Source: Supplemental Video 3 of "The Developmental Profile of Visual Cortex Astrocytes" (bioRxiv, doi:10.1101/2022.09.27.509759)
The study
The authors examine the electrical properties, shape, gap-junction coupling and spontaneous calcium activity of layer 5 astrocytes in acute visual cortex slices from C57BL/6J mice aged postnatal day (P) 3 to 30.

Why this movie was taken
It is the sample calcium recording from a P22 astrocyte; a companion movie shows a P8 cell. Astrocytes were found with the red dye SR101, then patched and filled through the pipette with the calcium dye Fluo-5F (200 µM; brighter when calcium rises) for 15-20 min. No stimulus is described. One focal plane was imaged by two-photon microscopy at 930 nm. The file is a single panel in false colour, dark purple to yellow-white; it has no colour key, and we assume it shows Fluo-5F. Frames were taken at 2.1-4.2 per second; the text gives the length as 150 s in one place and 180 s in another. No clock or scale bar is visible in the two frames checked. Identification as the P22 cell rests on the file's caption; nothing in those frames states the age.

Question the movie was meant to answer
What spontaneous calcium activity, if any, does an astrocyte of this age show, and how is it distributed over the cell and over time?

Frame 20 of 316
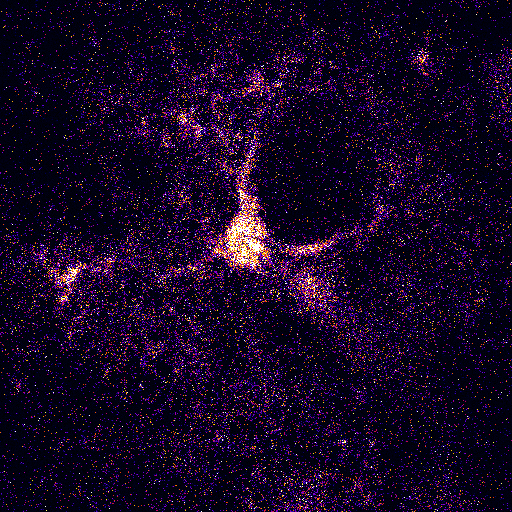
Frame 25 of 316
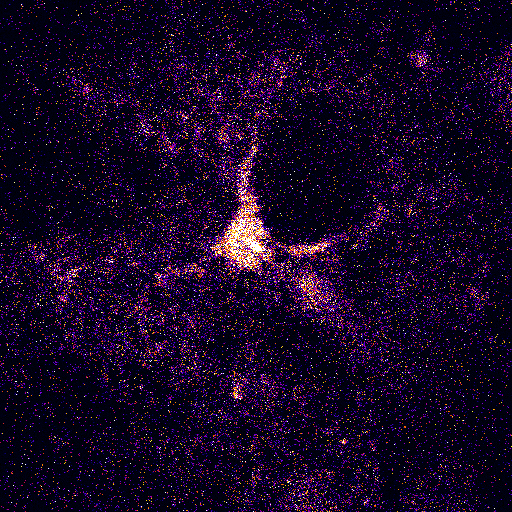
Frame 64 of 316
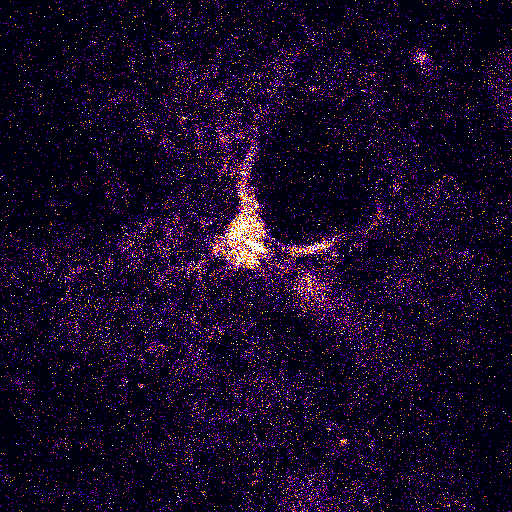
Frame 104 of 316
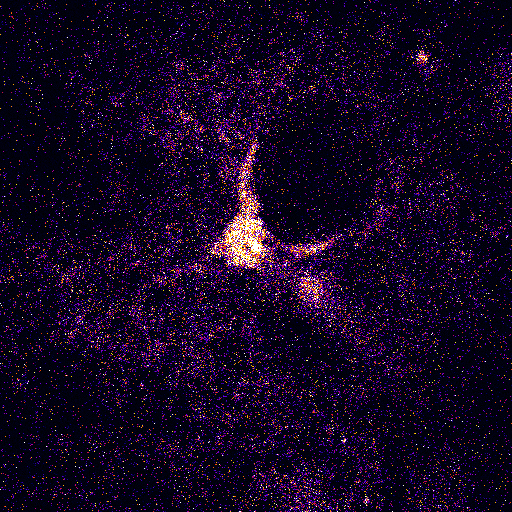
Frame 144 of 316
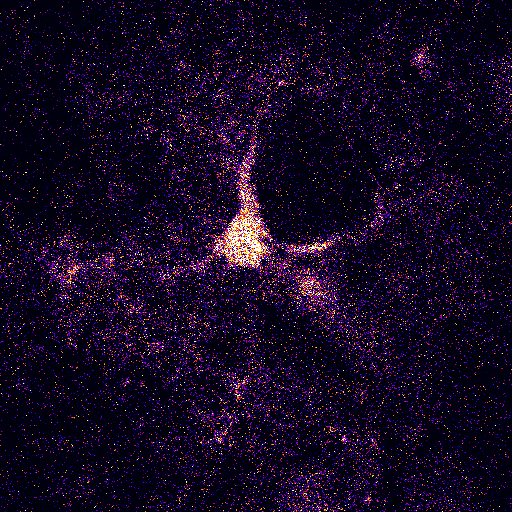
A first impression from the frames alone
Firing order between fork and intermediate branch reverses between events. Frames: in the first event (about frames 13-20) and at about frames 140-145 the fork leads and the intermediate branch follows within about a second. In the large event the intermediate branch is already raised at frame 241, when the fork is only starting, and the fork is bright at 244. Inference: the same pair of linked processes can be recruited outward-to-inward or the reverse, so the initiating site is not fixed. Shared input arriving with different delays would look similar.

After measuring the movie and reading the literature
Two astrocyte branches swap which fires first
In one resting mouse astrocyte, an outer branch tip lit up with calcium about 3 seconds before its inner neighbours in one event but about 0.6 seconds after them in another, which fits earlier reports that such signals can start at different places; whether the earlier pair was one spreading event or two separate ones is unsettled.

Does an outer fork of this astrocyte always fire before, or after, the branches just inside it? First, the limits: this is one cell, with one ordered event each way, and the test of whether the fork-first pair is really one event did not reach significance (p=0.066).

I decoded the false colour, read the authors' regions off Fig 5A and timed half-rises. In the first of three fork events there is no fork-first order at half-rise; the link is if anything slightly ahead, and only a faint glow at the fork core comes earlier. In the second, the fork comes first: the horizontal branch follows by 5.7 frames (95% interval 4.9-6.6, about 2.7 s) and the link by about one frame (interval just touching zero; positive in at least 98% of pixel resamplings). In the third, inner regions come first: link by 2.5 frames, horizontal and curved branches by about 1.4, all intervals excluding zero. The horizontal and curved signs survive three thresholds and two smoothings. Drift, repeated frames and scan timing do not explain them.

So the order differs between two of three events. Seen: rises begin at the fork in one and at the link and branch elbow in the other. Also seen: the large event follows the soma's only clear rise, beginning at a perisomatic stub around frame 228. This resembles the published rule that calcium runs inward until the soma fires, then outward (PMC11649242). Against it, the first event has a silent soma and no fork-first order, and the large event does not advance smoothly from the stub.

Untested: cause, mechanism and travel along the link, whose inner part is dim. Coincidence remains a serious rival. Order changes are no commoner than unrelated timings give: 4 of 9 pairs at P22 (0.475 expected), 7 of 22 at P8 (0.47 expected). Outside the large event, regions co-fire beyond chance only at an 8-frame window (p=0.001), not at 2, 3, 5 or 12 frames (p=0.06-0.22).

The paper does not discuss firing order in the passages read, but Fig 5A plots the swap; its 0.2 Hz filter and zero-lag correlations would hide it, and Fig 6 shows no direction. Multi-site and two-way calcium spread in astrocytes is known, so this is a small, unstimulated example. Many paired events per cell, sorted by prior soma rise and imaged faster in three dimensions, would decide it.

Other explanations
1. Coincident independent events (about 35%, chiefly for E2). For: fork and horizontal are 2.7 s apart in E2; fork/horizontal peaks within 7 frames in 2 of 2, p=0.066; order changes among pairs are no commoner than chance in either movie; co-firing excess without E3 is not robust. Against: link follows fork by about a frame in E2.

2. Shared external input with different delays (about 10% as sole cause; not testable here). Fits E3's close timing, not the preceding soma rise.

3. Noise, threshold or line-scan artefact: under 5% for E2 horizontal/curved and E3 (all 6 settings agree); likely for the claimed order in E1. Regions share scan rows, so row delay is negligible.

4. Drift or focus (under 3%): reference regions flat.

5. Fork and horizontal branch not joined in this plane: inner link SNR only 2-4.6. Not excluded; undercuts "linked processes".

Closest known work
Nearest: PMC11649242 (opened in passages): cortical astrocytes in vivo, sensory-evoked; domains activate toward the soma until it fires, then the surge runs outward. Same: both directions, and outward order after a soma rise. Differs: evoked, population averages, GCaMP6f.

PMC11089000 (opened in passages): hippocampal astrocytes in vivo; average spread from distal processes to soma over seconds; ROI delays "consistent for a given ROI", unlike the flip here.

PMC7170846 (opened in passages): spontaneous events start at nodes and sometimes spread to neighbours; its authors also could not separate a wave from sequential external activation. Much smaller scale.

PMC11062919 (opened in passages): V1 propagative events ex vivo and in vivo, a small subset; no repeated branch pair in passages read.

PMC4632942 (opened in passages): V1 domains vary between trials; no branch order in passages read.

PMC8216559 (opened in passages): review; events may stay local or spread to processes and soma.

Left as new: one identified branch pair seen in both orders without a stimulus, in 1 cell, one event each way. A flip on a named pair was not found in passages read; the search covers open papers only.

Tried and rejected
Inferno decode was poor (residual 13), replaced by Fire. Rejected: fork leading E1 at half-rise; drift, focus, splice artefacts; order change as evidence of coupling. Not robust: co-firing excess without E3, significant only at the 8-frame window. Whole-polygon link in E2 is unreliable because a bump near frames 150-157 captures its peak. No wave speed is claimed, since continuity along the link is not shown.

